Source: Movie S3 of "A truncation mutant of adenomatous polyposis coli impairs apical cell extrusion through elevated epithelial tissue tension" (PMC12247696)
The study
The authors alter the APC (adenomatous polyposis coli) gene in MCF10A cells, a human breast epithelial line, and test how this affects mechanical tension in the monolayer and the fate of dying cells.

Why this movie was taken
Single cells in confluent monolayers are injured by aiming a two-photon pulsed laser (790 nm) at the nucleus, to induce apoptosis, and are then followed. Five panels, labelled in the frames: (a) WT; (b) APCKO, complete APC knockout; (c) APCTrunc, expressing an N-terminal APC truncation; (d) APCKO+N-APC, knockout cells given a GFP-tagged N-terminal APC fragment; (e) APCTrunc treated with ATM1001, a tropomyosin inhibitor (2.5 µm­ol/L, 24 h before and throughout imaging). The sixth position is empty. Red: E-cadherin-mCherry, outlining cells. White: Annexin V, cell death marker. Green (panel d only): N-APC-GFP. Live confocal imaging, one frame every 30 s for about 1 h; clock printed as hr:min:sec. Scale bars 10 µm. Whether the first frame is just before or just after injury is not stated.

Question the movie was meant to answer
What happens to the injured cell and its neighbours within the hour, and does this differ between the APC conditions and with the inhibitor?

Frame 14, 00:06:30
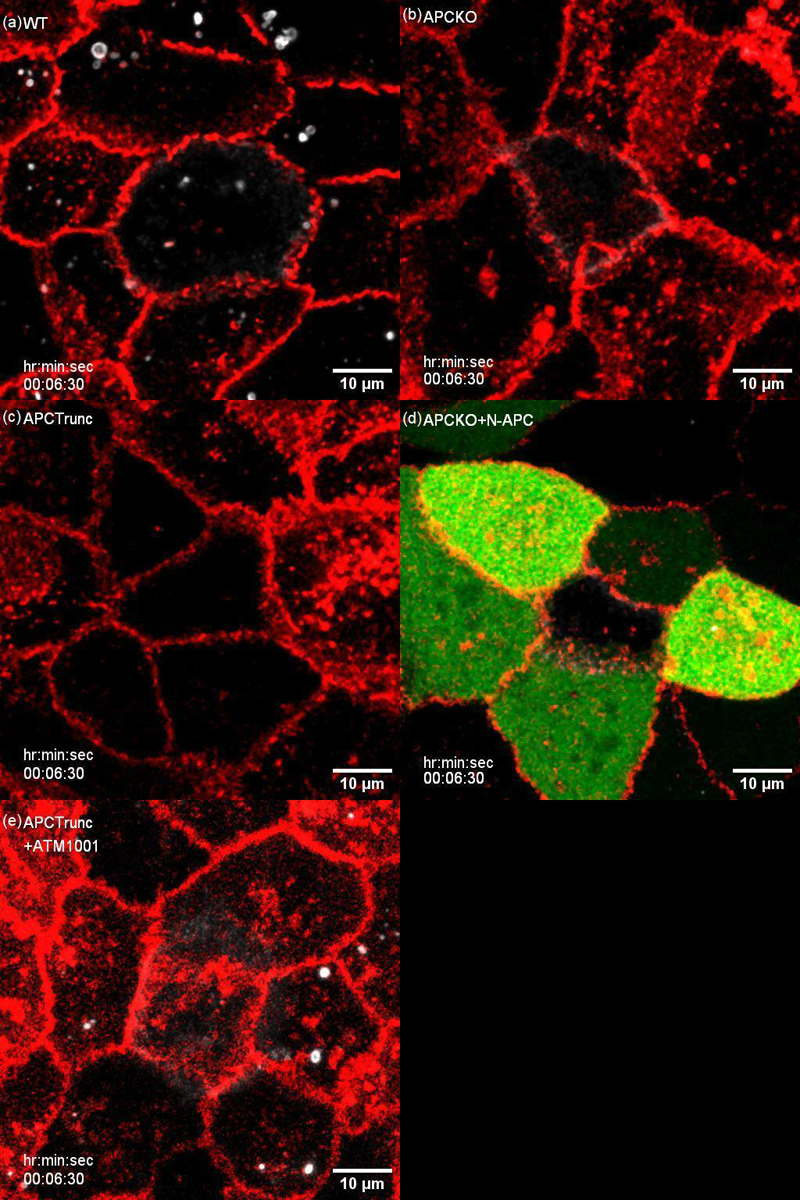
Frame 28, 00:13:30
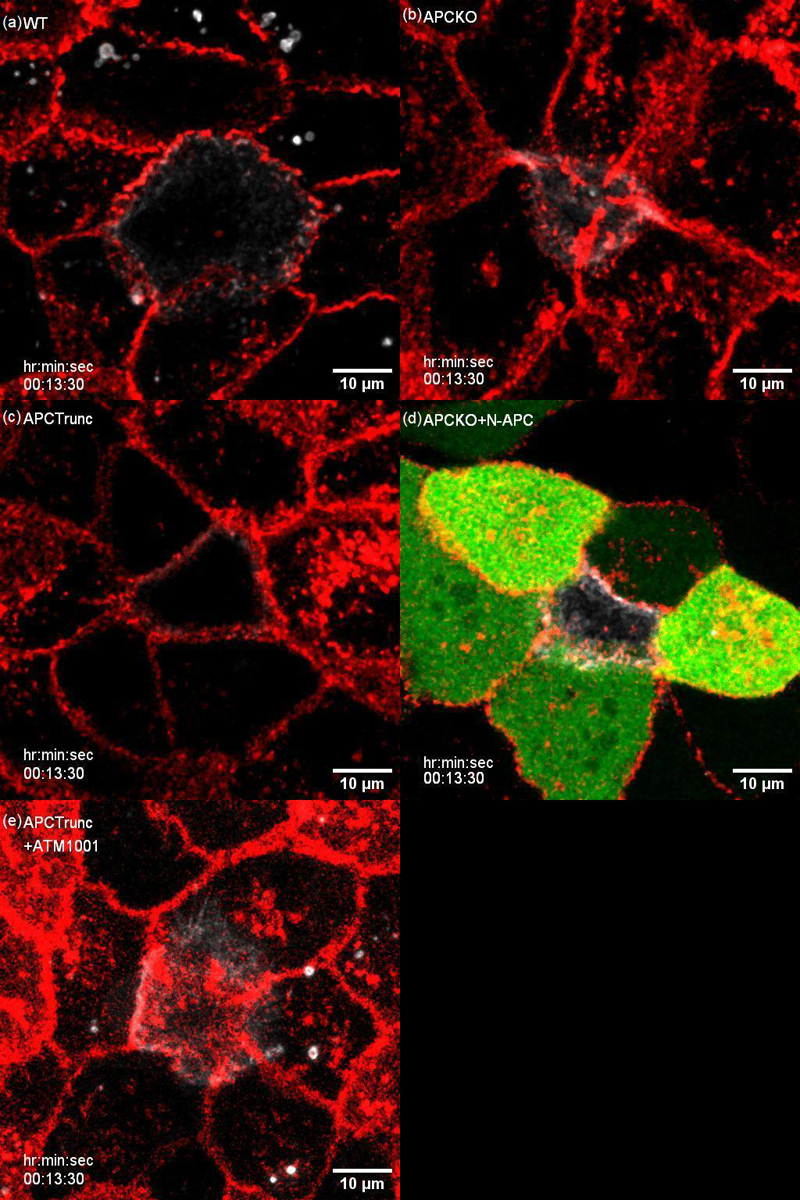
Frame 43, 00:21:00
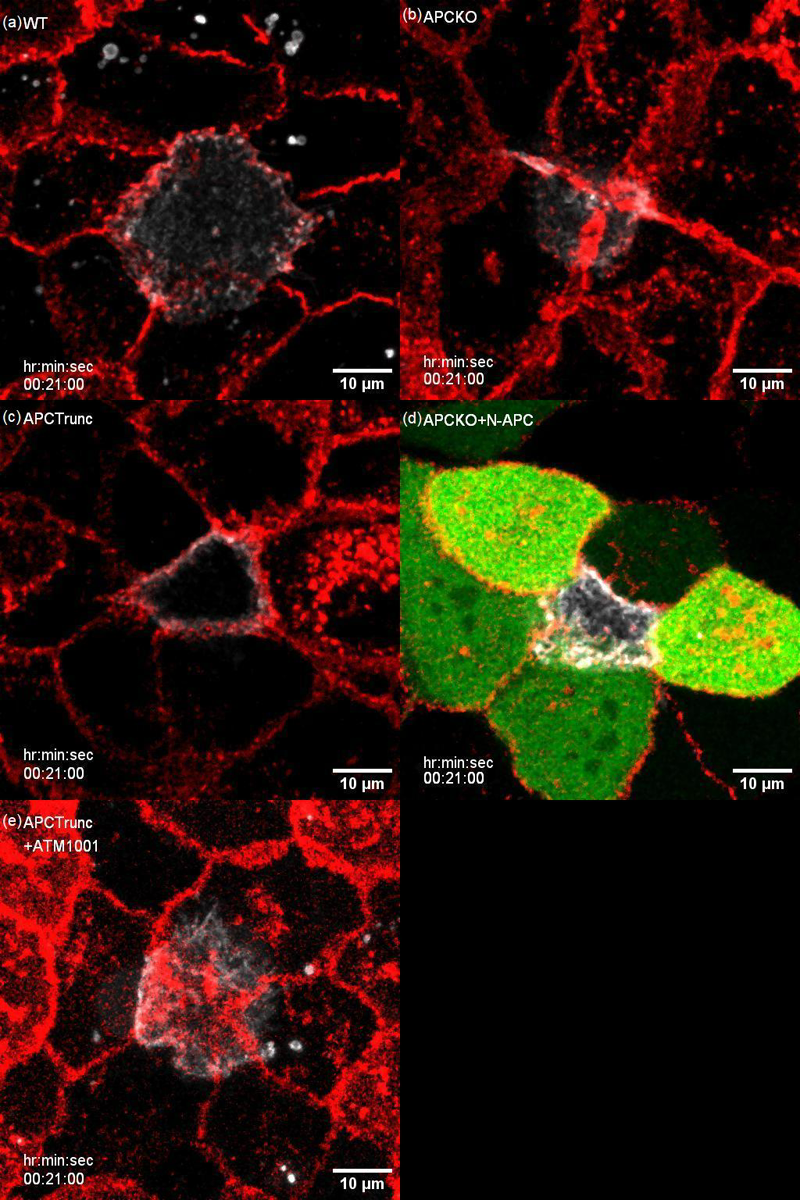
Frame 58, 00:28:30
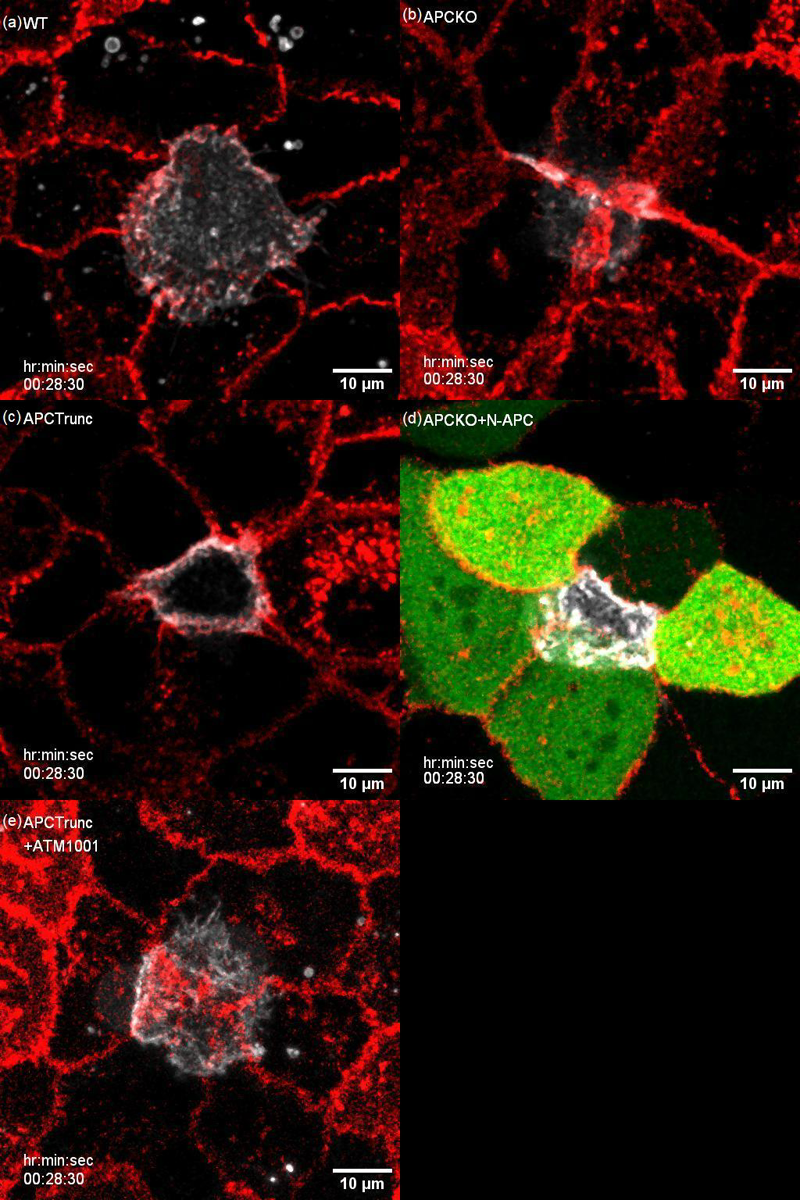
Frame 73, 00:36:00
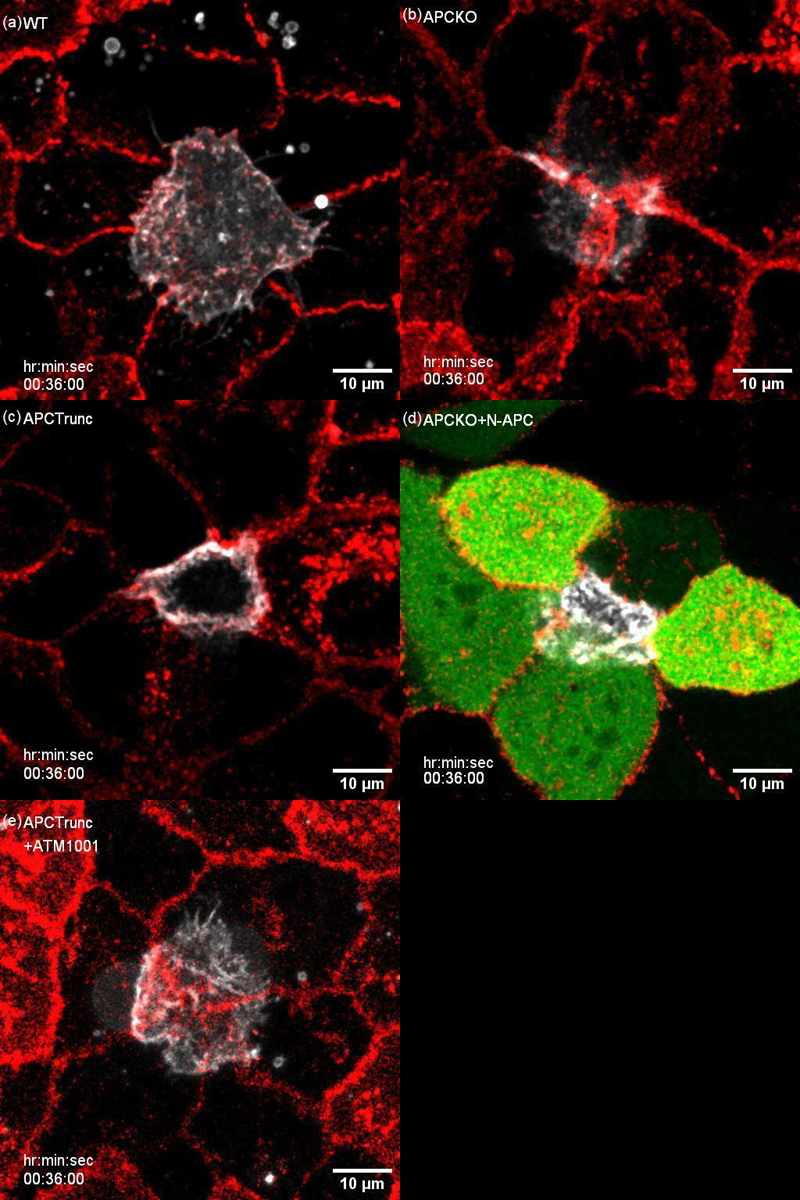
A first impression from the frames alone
APCTrunc neighbours constrict the dying cell as an intact ring that stalls open, while WT and APCKO neighbours build junctions across a still-broad corpse. Frames: the APCTrunc E-cadherin outline narrows, stays continuous and keeps a dark interior to the end; the notes estimate about 450 to 170 µm², mostly by 28:30. In APCKO, borders cross the corpse by about 18 min. In WT they enter from about 38 min and nearly meet. Established: extrusion can combine purse-string contraction with lamellipodial crawling. Inference: truncated APC may favour ring contraction over protrusive or junction-forming closure, or hold the dying cell's junctions so firmly that neighbours cannot cross. Loss and truncation would then act in opposite directions, not as graded loss of function. One cell per condition and one plane leave cell variation and focal height as alternatives.

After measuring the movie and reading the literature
Truncated-APC sheet fails to close over dying cell
In the one cell filmed per condition, neighbours met across the dead cell in normal and APC-less sheets, but in the truncated-APC sheet the dead cell shrank by roughly a third and stayed lodged inside an open ring for the hour, which is the extrusion failure the source paper already reports and counts.

When an epithelial cell dies, its neighbours normally push it out and close the sheet beneath it. The first reader noticed that the dying cell in the truncated-APC sheet stays inside a closed ring, while in normal and APC-less sheets borders appear across the corpse. For the one cell filmed in each, this holds. The APCTrunc lumen contains essentially no E-cadherin to the end; APCKO core signal exceeds distant junctions by 9:30 and WT by about 40 min (images). The ring is unbroken at nearly all angles.

No test of cause could be run: there is no actin, myosin or Rac reporter, no z-series over time and no replicate. About a third of WT cells also fail in the paper's counts, so the movie alone cannot show a genotype difference.

The narrowing is overstated. After about 25 min the outer Annexin V edge barely moves (317 to 296 µm²), while the lumen falls from 125 to 68 µm² as the rim thickens. True shrinkage is about 25-30%. 'Stalled' therefore fits the outer edge better than the lumen. Early narrowing is not peculiar to truncated APC, since the APCKO outline also falls before and during bridging, though its exact corpse size depends on threshold. Contraction of the dying cell, a known feature of apoptosis, could account for it. In panel d a neighbour carrying the N-terminal fragment spreads into the corpse region without field drift, which weakens the idea that the fragment replaces protrusion with ring contraction. That is one mosaic cell.

The imaging plane matters. The WT target swells from 423 to about 710 µm² and closes late, but Fig 3a shows what looks like a more basal view, already closed at 25 min. MDCK cells likewise seal basally before their apical outline shrinks. For APCTrunc, the side view shows the corpse between E-cadherin walls down to the glass with no junction beneath, so focus does not explain the open ring at 25 min.

The source paper reports the main point: these same cells in Fig 3a-b, counts (WT about 67%, APCKO higher, APCTrunc below 20%), failure with N-APC, rescue with ATM1001, and neighbours forming a rosette. Opposite effects of loss and truncation are thus published. Movie S4 agrees, one organoid cell each: the WT site fills and the truncated one does not (Fig 4). A choice between ring and crawling closure is outside the text I read, but is weakly supported. The finding is real and already in the source paper, with little added.

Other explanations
(1) Truncated APC switches neighbours to purse-string closure instead of protrusion: about 10%. For: intact ring and falling area. Against: the APCKO outline also falls early (431 to 179 µm² by frame 30, partly because junctions enter) and yet is bridged; in panel d the GFP-bright area of an N-APC-expressing neighbour spreads into the lower corpse region (27.5 at frame 10 to 104 at frame 120, equal to that neighbour's 96), and that field drifts under 1 px. This is one mosaic cell in a different line, so it weakens the rival and does not exclude it.
(2) Focal height hides bridging in APCTrunc: about 5%. Against: Fig 3b; later basal closure is not excluded.
(3) Focal height distorts WT timing: about 80% likely as a side issue. Fig 3a WT looks like a more basal view of the same field and is closed at 25 min; the movie plane is open at 24:30. The match of fields is by eye.
(4) Bleaching hides a junction: under 5%; WT and APCKO dim too, and their core junctions stay clear.
(5) Target junctions too firm for neighbours to cross: cannot be separated from high tension.
(6) Ordinary cell-to-cell variation: cannot be excluded from the movie; the paper's replicated counts argue against it.

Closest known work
PMC12247696 (opened) is the nearest: same cells, same contrast, with counts and side views. Left as new: only the area curves, the correction that the late narrowing is rim thickening, and the note that movie and Fig 3a differ for WT. PMC7810754 (opened, passages): MDCK laser-induced extrusion combines basal lamellipodia and discontinuous actomyosin cables; basal sealing takes 30 min and precedes apico-lateral closure; blocking Rac1 or contractility lowers success. Same: sealing under a broad corpse, plane-dependent timing. Differs: no APC. PMC8789724 (opened, passages): review of neighbour contractility, lamellipodia and apoptotic-cell hypercontractility. PMC8860846 and PMC7349681: search entries only, not opened.

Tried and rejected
Watershed outline leaked at frame 20, replaced by a polar shortest path, which follows the inner Annexin V rim late and is not a cell outline once junctions cross in b, e and late a. Annexin V footprints before about frame 40 pick up debris or text; the APCKO ones are threshold-dependent (300, 268, 310 µm² at 25 but 36, 24, 142 at 50 for frames 30-50), so I withdraw the claim that the APCKO corpse shrinks to exactly the same size. First organoid core measure failed on a junction and was redone. Panel e ratios are uninformative. One search for the cited 2024 tension paper found nothing relevant.

